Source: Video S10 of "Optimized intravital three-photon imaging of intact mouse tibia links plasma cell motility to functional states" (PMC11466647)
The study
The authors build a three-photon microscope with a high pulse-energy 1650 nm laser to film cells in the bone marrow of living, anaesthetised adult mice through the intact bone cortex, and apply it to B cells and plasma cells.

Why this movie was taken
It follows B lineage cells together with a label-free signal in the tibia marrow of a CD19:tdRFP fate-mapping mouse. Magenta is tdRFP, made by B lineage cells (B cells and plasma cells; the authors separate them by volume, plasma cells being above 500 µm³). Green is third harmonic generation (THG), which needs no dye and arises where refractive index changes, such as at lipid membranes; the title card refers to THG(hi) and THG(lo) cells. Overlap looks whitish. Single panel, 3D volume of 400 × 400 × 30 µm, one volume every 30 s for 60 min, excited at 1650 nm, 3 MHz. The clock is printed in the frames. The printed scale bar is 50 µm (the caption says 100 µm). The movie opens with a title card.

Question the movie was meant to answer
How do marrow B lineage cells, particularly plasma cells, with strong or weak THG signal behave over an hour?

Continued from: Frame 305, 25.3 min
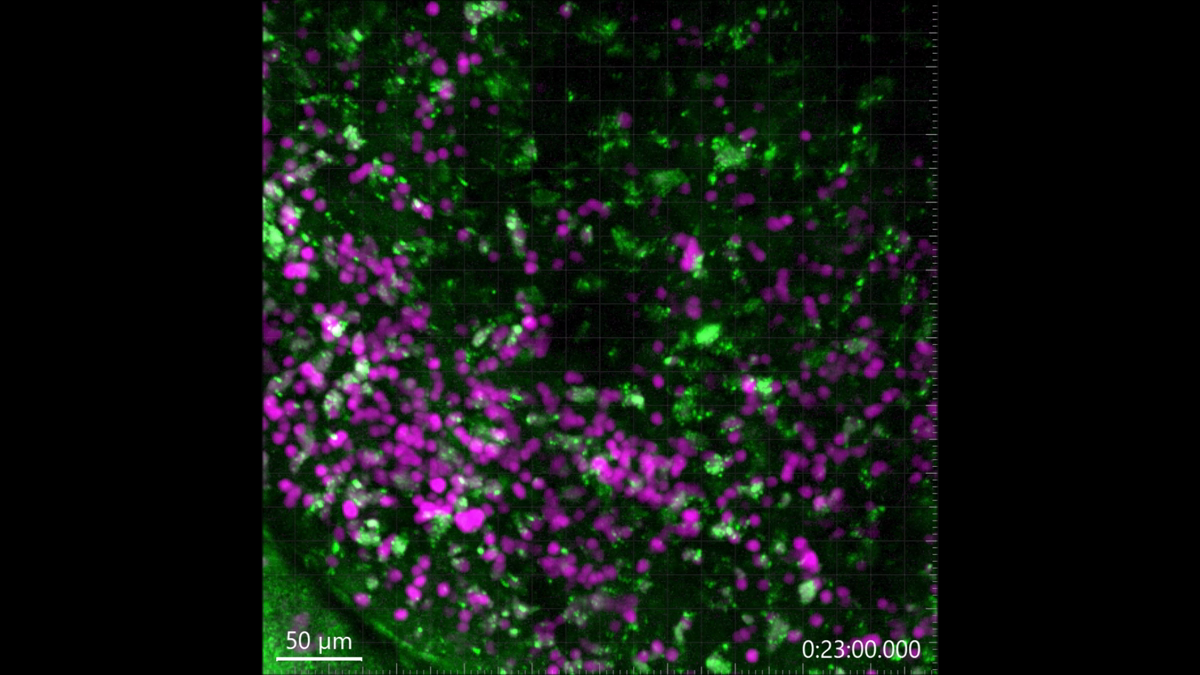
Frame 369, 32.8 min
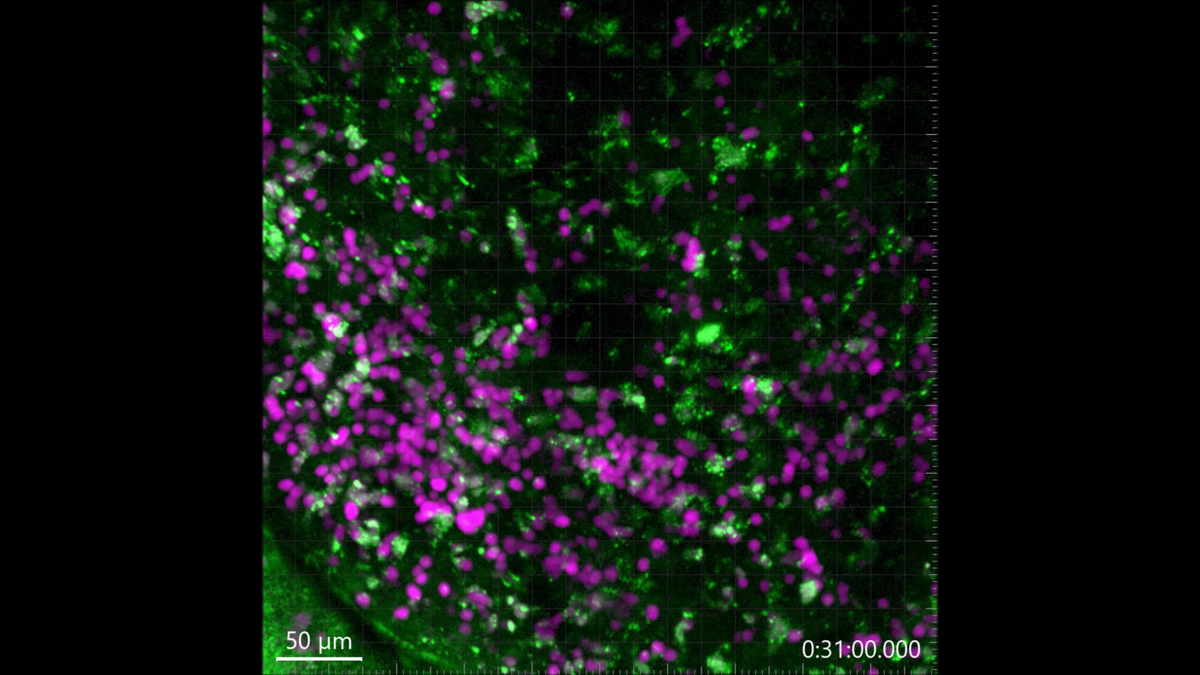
Niche retention continues to 31 min on the printed clock, while one migrating cell shows a stop-and-go gait. The bright small cell that had been crawling beside the dim tdRFP group pauses from 23 to 25.5 min, covers about 10 µm between 26 and 27 min, then rests again. Such bursts are usual for lymphocytes probing a crowded tissue.

The large plasma cell candidate keeps its place and area while its outline turns from rounded to three-cornered, so an anchored cell, or a tight group read as one, can still change shape. The lobed tdRFP-positive patch beside it remains about 20–22 µm long on the same granular THG-bright material, with no spreading or withdrawal. At the sparse upper edge, small cells that stood apart at 29 min touch in a short chain at 31 min.

A compact THG spot among crowded cells near the bone, bright since the start, slowly gains tdRFP over it while its THG hardly changes. A tdRFP cell may be sliding above or below it, or a THG-bright cell may be taking up tdRFP material. Either way, it is not a THG switch. Most larger THG patches persist, so their THG reflects structures stable for at least half an hour.

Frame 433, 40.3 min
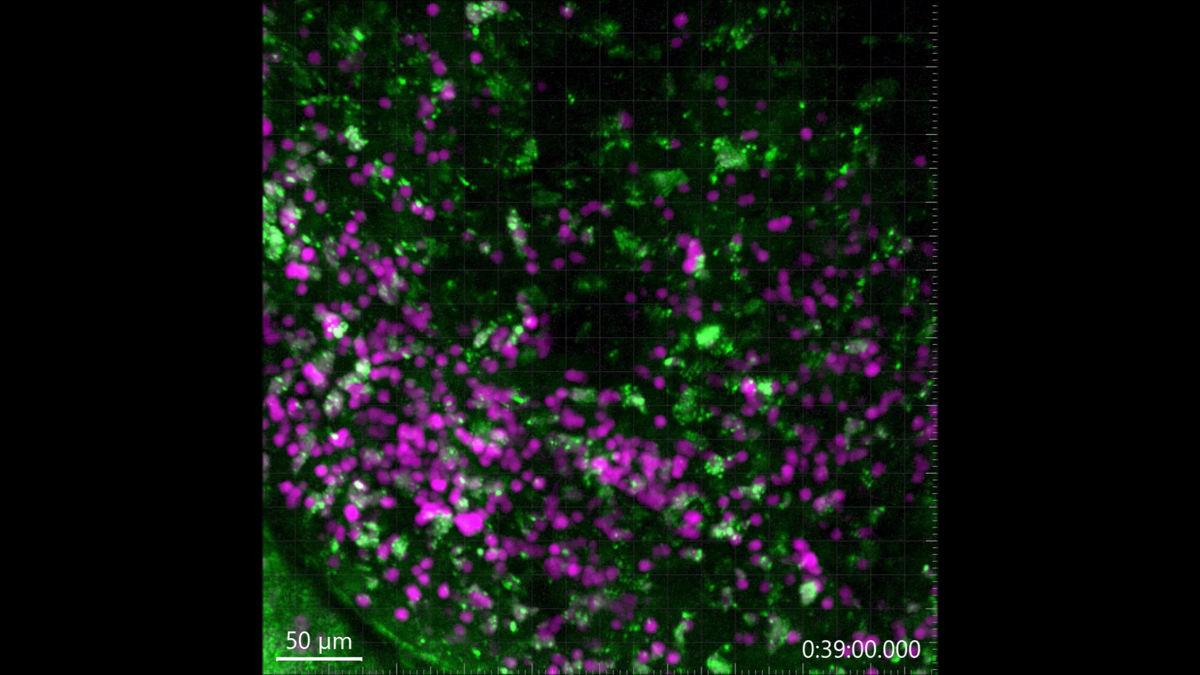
Retention continues to 39 min on the printed clock, with movement still concentrated in a few small B lineage cells. The large plasma cell candidate near the bone keeps its place and broad body, changing only slightly in outline, and its lobed tdRFP-positive neighbour stays on the same granular THG-bright material at about the same length. The bright small cell that hopped near 26 min shifts another 7 µm or so between 31 and 35 min and then settles beside small THG puncta, so its migration is intermittent. At the sparse upper edge, the chain of touching cells separates into one bright cell and a fainter neighbour.

The compact spot among crowded cells near the bone turns from THG-only to whitish. Its THG stays nearly constant and its site fixed; what rises, steadily from 31 to 39 min, is tdRFP, first over the spot and then around it. The likeliest cause is a tdRFP-positive cell moving over or under a fixed THG-bright structure, though a phagocyte taking up tdRFP material would look similar. Apparent THG(hi) status can thus come and go without any change in THG. Larger THG patches mostly remain stable.

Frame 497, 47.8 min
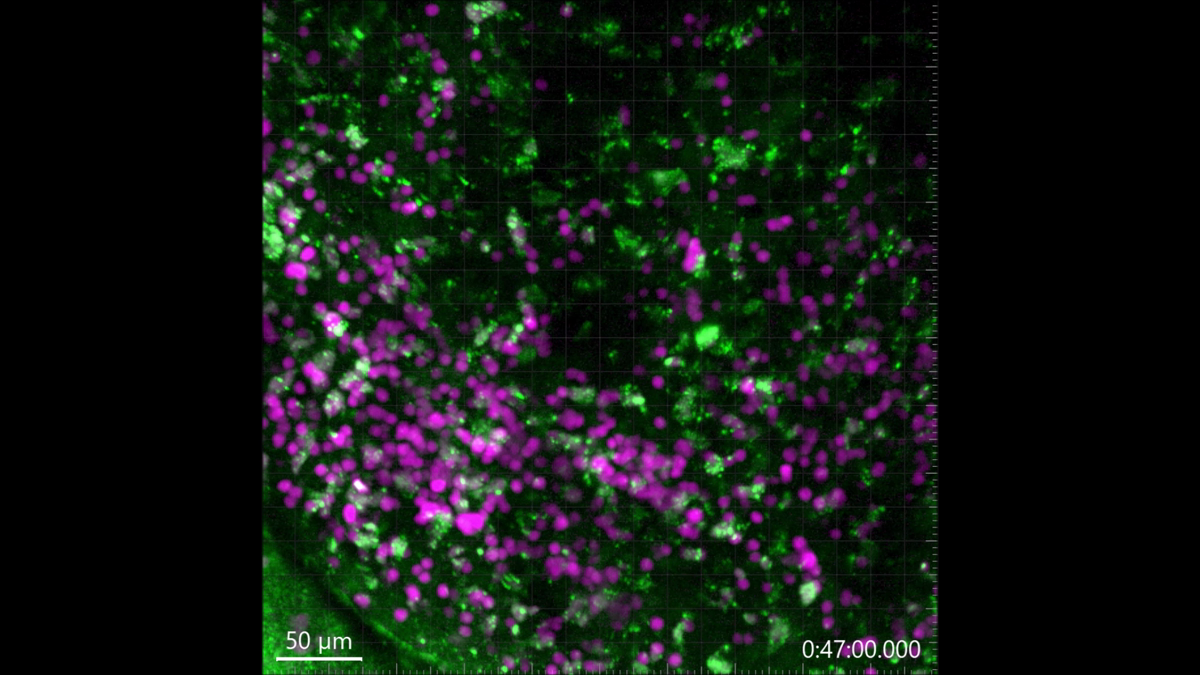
Most B lineage cells are still retained at 47 min on the printed clock, and the plasma cell candidate near the bone is among the steadiest, keeping its broad body and little THG of its own. Its lobed neighbour changes outline only slightly on the same granular THG-bright material. The small cell that had crawled and hopped earlier now stays within a few micrometres, so a cell can pass from migration to rest within the hour.

Other small cells keep exchanging contacts. At the upper edge of the sparse marrow, one bright cell with a fainter neighbour gives way to several dimmer cells. On the opposite side of the sparse marrow, a bright cell that had been pressed against rod-like THG is missing from that contact at 45 min, when a bright cell lies about 12 µm away, and the contact is filled again by 47 min. This looks like one cell leaving and returning, though two cells trading depth would give the same view.

Over the compact THG spot among crowded cells, tdRFP keeps rising and now spreads beyond it as a small cell-shaped body, while THG there stays about the same. This favours a B lineage cell coming to overlie the spot, or enclosing it, over a gain of THG.

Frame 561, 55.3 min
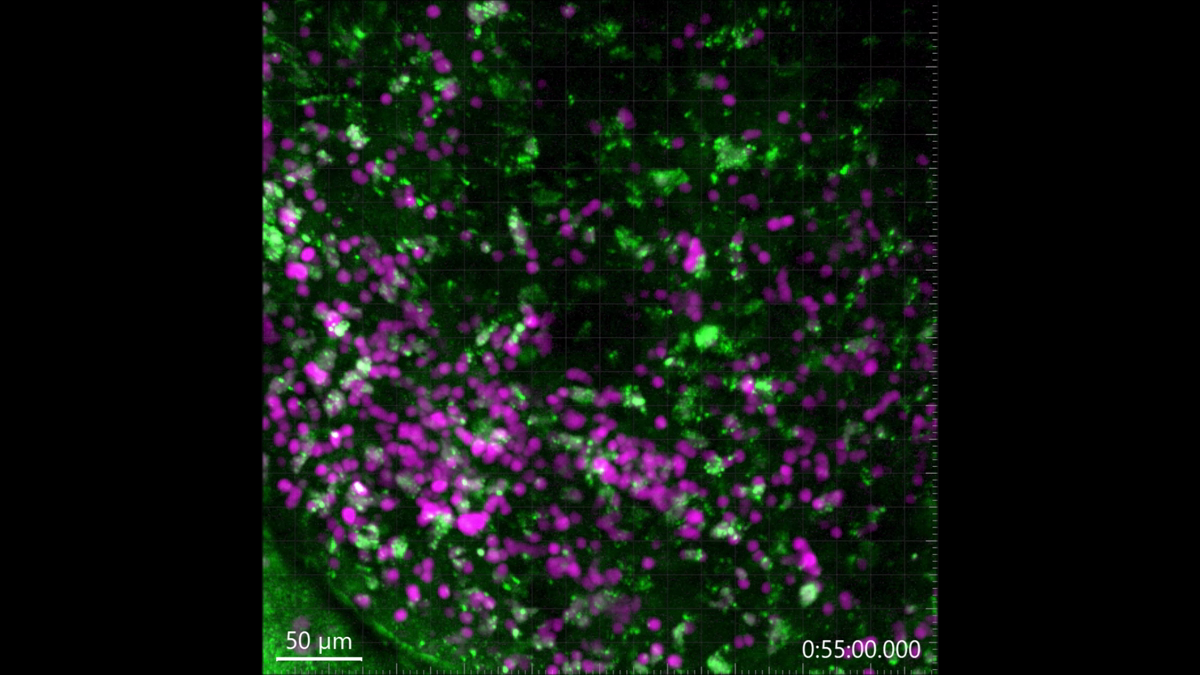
Stable retention with local exchange continues to 55 min on the printed clock. The large plasma cell candidate keeps its tdRFP-bright body and low THG, and after correction for tissue drift its centre lies within about 2 µm of where it began, although its outline is now more three-cornered than rounded. Its lobed neighbour remains against the granular THG-bright material with only small outline changes.

Small B lineage cells still do most of the rearranging. At the sparse upper edge, cells change spacing and a few appear or fade, while the larger THG patches beside them hold position. This fits slow local crawling or passage through depth. No cell makes a clear sustained run in these 8 min, and nothing shows exit into a vessel.

The compact THG spot near the bone now lies within a tdRFP-bright body larger than the spot, and the two keep the same site. Because the THG was there before the tdRFP, the overlap probably arose by a B lineage cell covering or enclosing the structure, or by uptake of tdRFP material, rather than by a THG(lo) cell turning THG(hi). Without depth separation the owner of the THG remains unknown.

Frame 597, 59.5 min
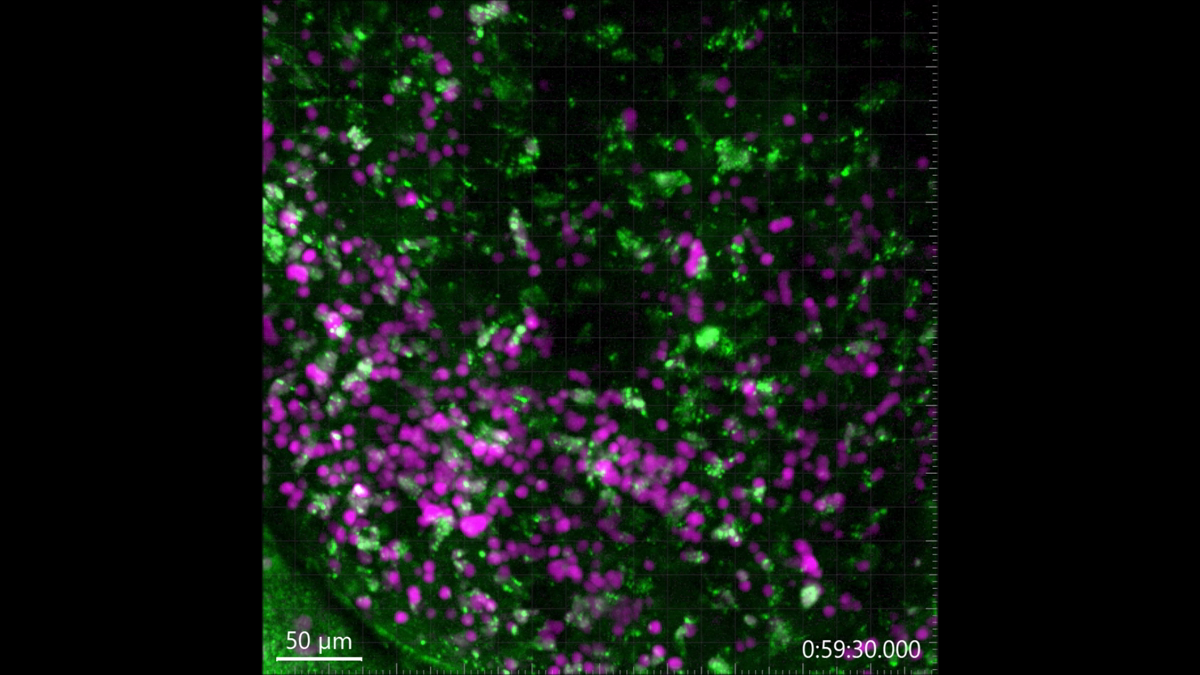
The hour closes, at 59:30 on the printed clock, with the marrow still holding most of its B lineage cells. The large plasma cell candidate near the bone keeps its place, broad body and low THG, and its lobed neighbour stays on the same granular THG-bright material. Elsewhere, another large tdRFP-bright body sits beside a compact cell with overlapping tdRFP and THG, both within about 4 µm of where they began. If that compact cell is truly THG(hi), retention does not depend on strong THG, though it could be a THG-bright cell stacked with a B cell.

Small cells supply the movement, sometimes fast. In the sparser marrow, a bright tdRFP cell emerges at 56 min from a granular THG patch, moves about 9 µm away from it by 58 min, and is gone from there one volume later. Just beyond, the bright cell touching rod-like THG is displaced by several micrometres at 57.5 min and the contact is occupied again by 58.5 min. Whether the first cell filled that place or left through depth cannot be told.

The hour therefore supports stable holding of large bodies with intermittent migration of a minority of small cells. It shows neither vessel exit nor a proven THG switch, and cannot link THG to antibody secretion.

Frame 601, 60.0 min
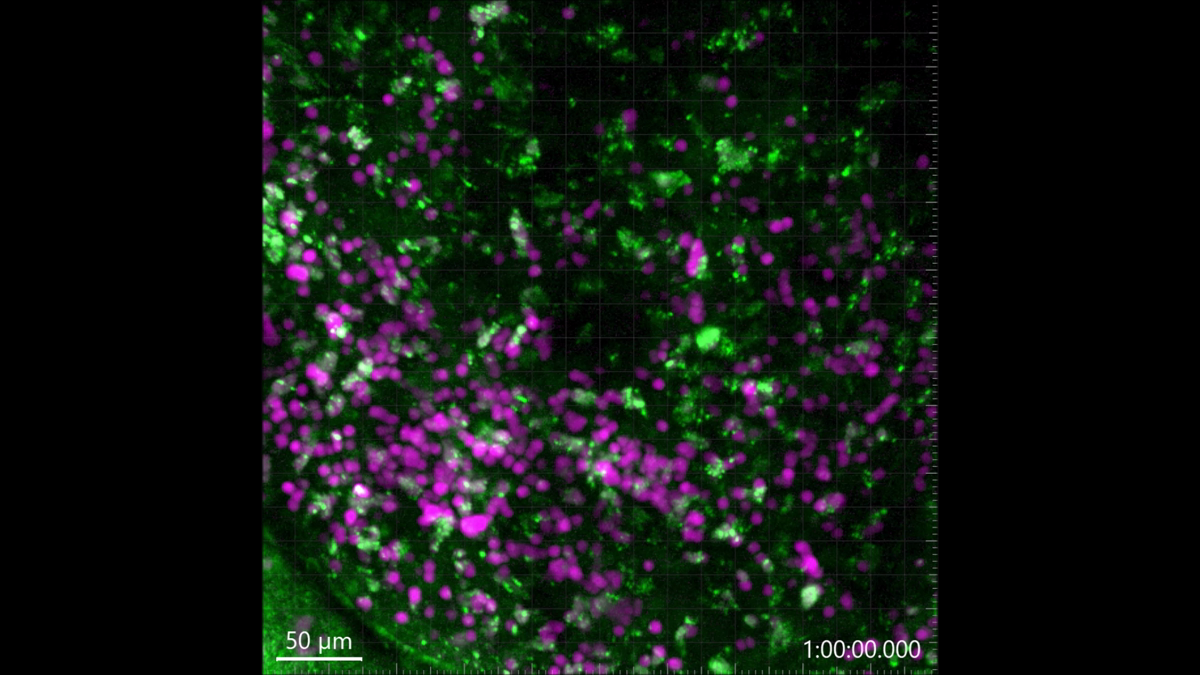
The marrow shows little change over this last 30 s volume, to 1:00:00 on the printed clock: the plasma cell candidate near the bone keeps its broad tdRFP-bright body and low THG, and the dense cluster keeps its neighbours. The compact THG-bright cells and the bone edge also hold, and the whole tissue drifts by less than 0.5 µm.

The clearest exception is in the sparser marrow, beside rod-like THG structures. There, tdRFP is lost from one spot and gained about 9 µm away, the largest change anywhere in this step. A bright small cell has probably moved off, leaving behind a dimmer neighbour that it already touched. A similar displacement occurred here at 57.5 min, so this is a restless site rather than a single event. If one cell made the whole step, it moved at about 18 µm per minute, fast but possible for a lymphocyte; two cells shifting in depth could mimic it. Division is unlikely, because no rounding or cleavage is seen and the dimmer cell was there before.

Small cells can therefore change contacts within 30 s while most of the lineage remains retained. No separable tdRFP cell shows a convincing THG switch.

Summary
CD19-driven recombination permanently marks B lineage cells with tdRFP, while THG shows membranes, granules and other refractive boundaries in any cell. In other work, CXCL12, integrin contact with stroma and survival factors such as APRIL help hold and sustain plasma cells in marrow. After the title card, the printed clock (used here) runs from 0 to 60 min. Most tdRFP cells are small and round, densest in a zone near the bone, and largely keep their positions: small cells that could be followed shift by a median of about 1 µm in 10 min. A broad plasma cell candidate near the bone stays within about 2 µm of its site after drift correction, with low THG, while its outline turns from rounded to three-cornered. A minority of small cells move more. One appears near 10.5 min, crawls about 11 µm from 16 to 23 min, hops about 10 µm near 26 min, and is at rest by 36 min. An endosteal row loosens by 23 min, and cells in the sparse marrow make contact changes within single volumes near 45, 57 and 60 min. Most THG-bright structures persist. One compact THG spot, bright from the start, becomes covered by tdRFP from roughly 20 to 47 min. Retention thus coexists with local, intermittent migration.

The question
The movie answers this partly. Retention is clear: the low-THG plasma cell candidate keeps its site for the hour, as does another large tdRFP-bright body beside a compact cell with overlapping tdRFP and THG. That compact cell also stays within about 4 µm, and a cluster with strong overlap deeper in the marrow holds its place too, suggesting that retention does not require one THG level. The clearest movers are small and mostly THG(lo), but most small cells remain too. This agrees with other marrow imaging, in which large CD19-lineage cells are rather static and small ones more motile (PMC5735140) and long-lived plasma cells are sessile (PMC11186632). A behavioural difference between THG(hi) and THG(lo) plasma cells is not shown. The projected view gives no cell volumes and cannot separate internal THG from a stacked neighbour. I saw no proven THG switch, and antibody secretion was not measured.

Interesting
1. Large tdRFP-bright bodies stay beside the same granular THG-bright material for the hour. These neighbours may be myeloid niche cells; eosinophils and megakaryocytes have been reported as parts of the plasma cell niche (PMC4182881). Persistence is well supported, their identity and function are not. Myeloid reporters, contact compared with randomised positions, and selective depletion would test this.

2. A compact spot near the bone is THG-bright and fixed throughout, while tdRFP over it more than doubles between 16 and 39 min and then spreads into a cell-sized body. No other bright THG spot that I checked gained comparable tdRFP. A B lineage cell may have slid over or enclosed the structure, or a THG-bright phagocyte may have taken up tdRFP material. The gain is clear, its cause uncertain. It warns that a cell can look THG(hi) through overlap alone. Single optical sections and a macrophage reporter would separate these.

3. One small cell alternates rest, slow crawling of about 1.6 µm per minute and a hop of about 10 µm in a minute, then stops. Its path is fairly clear; that it is one cell through the hop is likely, not certain. It may search between short-lived stromal contacts. Stromal CXCL12 reporters with faster sampling, and blocking CXCR4 or VLA-4, would test what starts and stops it.

